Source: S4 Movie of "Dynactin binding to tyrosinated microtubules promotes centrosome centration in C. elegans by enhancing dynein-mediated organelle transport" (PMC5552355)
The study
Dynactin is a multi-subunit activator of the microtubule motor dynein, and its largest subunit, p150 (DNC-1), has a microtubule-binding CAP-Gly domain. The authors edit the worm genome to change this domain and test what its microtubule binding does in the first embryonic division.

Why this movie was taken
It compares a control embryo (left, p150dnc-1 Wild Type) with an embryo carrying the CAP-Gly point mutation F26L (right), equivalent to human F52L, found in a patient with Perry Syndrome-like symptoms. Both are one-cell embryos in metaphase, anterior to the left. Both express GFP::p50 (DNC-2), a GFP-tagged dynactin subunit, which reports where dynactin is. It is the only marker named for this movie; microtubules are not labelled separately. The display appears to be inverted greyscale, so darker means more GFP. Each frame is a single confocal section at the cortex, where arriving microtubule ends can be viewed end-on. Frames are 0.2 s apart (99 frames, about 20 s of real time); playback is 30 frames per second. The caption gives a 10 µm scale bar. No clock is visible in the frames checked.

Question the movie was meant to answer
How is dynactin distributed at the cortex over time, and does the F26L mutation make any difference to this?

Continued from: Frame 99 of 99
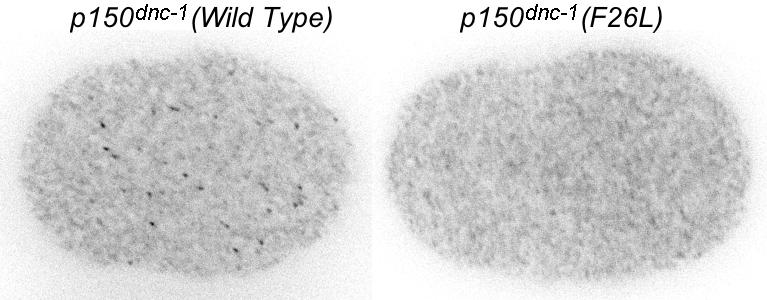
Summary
During metaphase, astral microtubules grow to the cortex, where, from other work, anchored dynein pulls on them to position the spindle. Dynactin probably reaches the cortex on their growing plus ends: in a companion movie of this study, GFP::p50 coincides with the plus-end marker EBP-2 on astral tips. In the control, GFP::p50 marks a diffuse pool plus scattered compact foci and short streaks, present in both halves from 0 to 19.6 s. The population lasts while its members change: many foci load over about 0.4–0.8 s, stay nearly in place, and remain above half their peak for about 1.4 s (median), with a few lasting much longer. Neighbours gain and lose dynactin independently. Foci crowded the posterior pole around 3 s, gathered near mid-embryo around 7–10 s and shifted posteriorly again around 16 s, each time temporarily. Their number also fluctuated, falling by about half near 5 s and partly recovering. This fits microtubule ends arriving, holding dynactin and then losing it, rather than permanent cortical anchors. In the F26L embryo, the diffuse pool persists throughout, but only faint specks and streaks appear; the strongest reached about half the strength of the strongest control foci.

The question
Control dynactin forms short-lived foci across the cortex, renewed continually; F26L nearly abolishes them while a diffuse p50 pool remains. At a level passed by about 15 control foci per frame, F26L shows one spot in roughly seven frames. The movie answers the distribution question clearly for these two embryos: frames 1, 22, 45, 72 and 99 all show the contrast, and frames 11–19 follow one control focus from loading to loss. It answers the mechanism only partly. Poor loading of mutant dynactin onto microtubule ends is the likeliest reading. A small focal difference is an unlikely explanation, because F26L also lacks most astral dynactin comets in this study's embryo-centre movie. Microtubules are unlabelled, however, so fewer arriving ends remain possible. One embryo per genotype gives no measure of variation here, and force on the spindle is not shown.

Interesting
1. Control foci vary in lifetime. EB1-marked ends are reported to stay at the cortex for about a second (PMC5071606); most dynactin foci here last 1–2 s, and one site just ahead of mid-embryo stayed occupied from about frame 53 to 75, dimming once and recovering. Some ends may pause, or successive ends may reuse a site. The variation is fairly certain; its cause is not. Imaging dynactin with tubulin and EBP-2, with and without GPR-1/2, would test this.

2. One control streak slid along the cortex toward the anterior from about frame 88 to the end, by about 5% of the embryo's length, at roughly 1 µm/s. More generally, among the foci that shifted measurably, most moved outward, away from the embryo's centre. This suggests that some ends keep growing along the cortex after contact while carrying dynactin. The movement is certain; that it is growth is probable. Co-imaging tubulin would test it. Close pairs of foci, by contrast, were no more common than chance placement would give.

3. F26L dynactin sometimes leaves faint signals lasting several frames, the clearest being an oblique posterior streak in frames 41–50, with another at nearly the same place in frames 95–99. The mutant may bind ends weakly without accumulating, perhaps through remaining EB or other contacts. Confidence is moderate for these streaks and low for specks lasting only two frames, because adjacent displayed frames share some signal and brief noise would look the same. More sensitive imaging with labelled microtubule ends, with and without EBP-2, would test it.

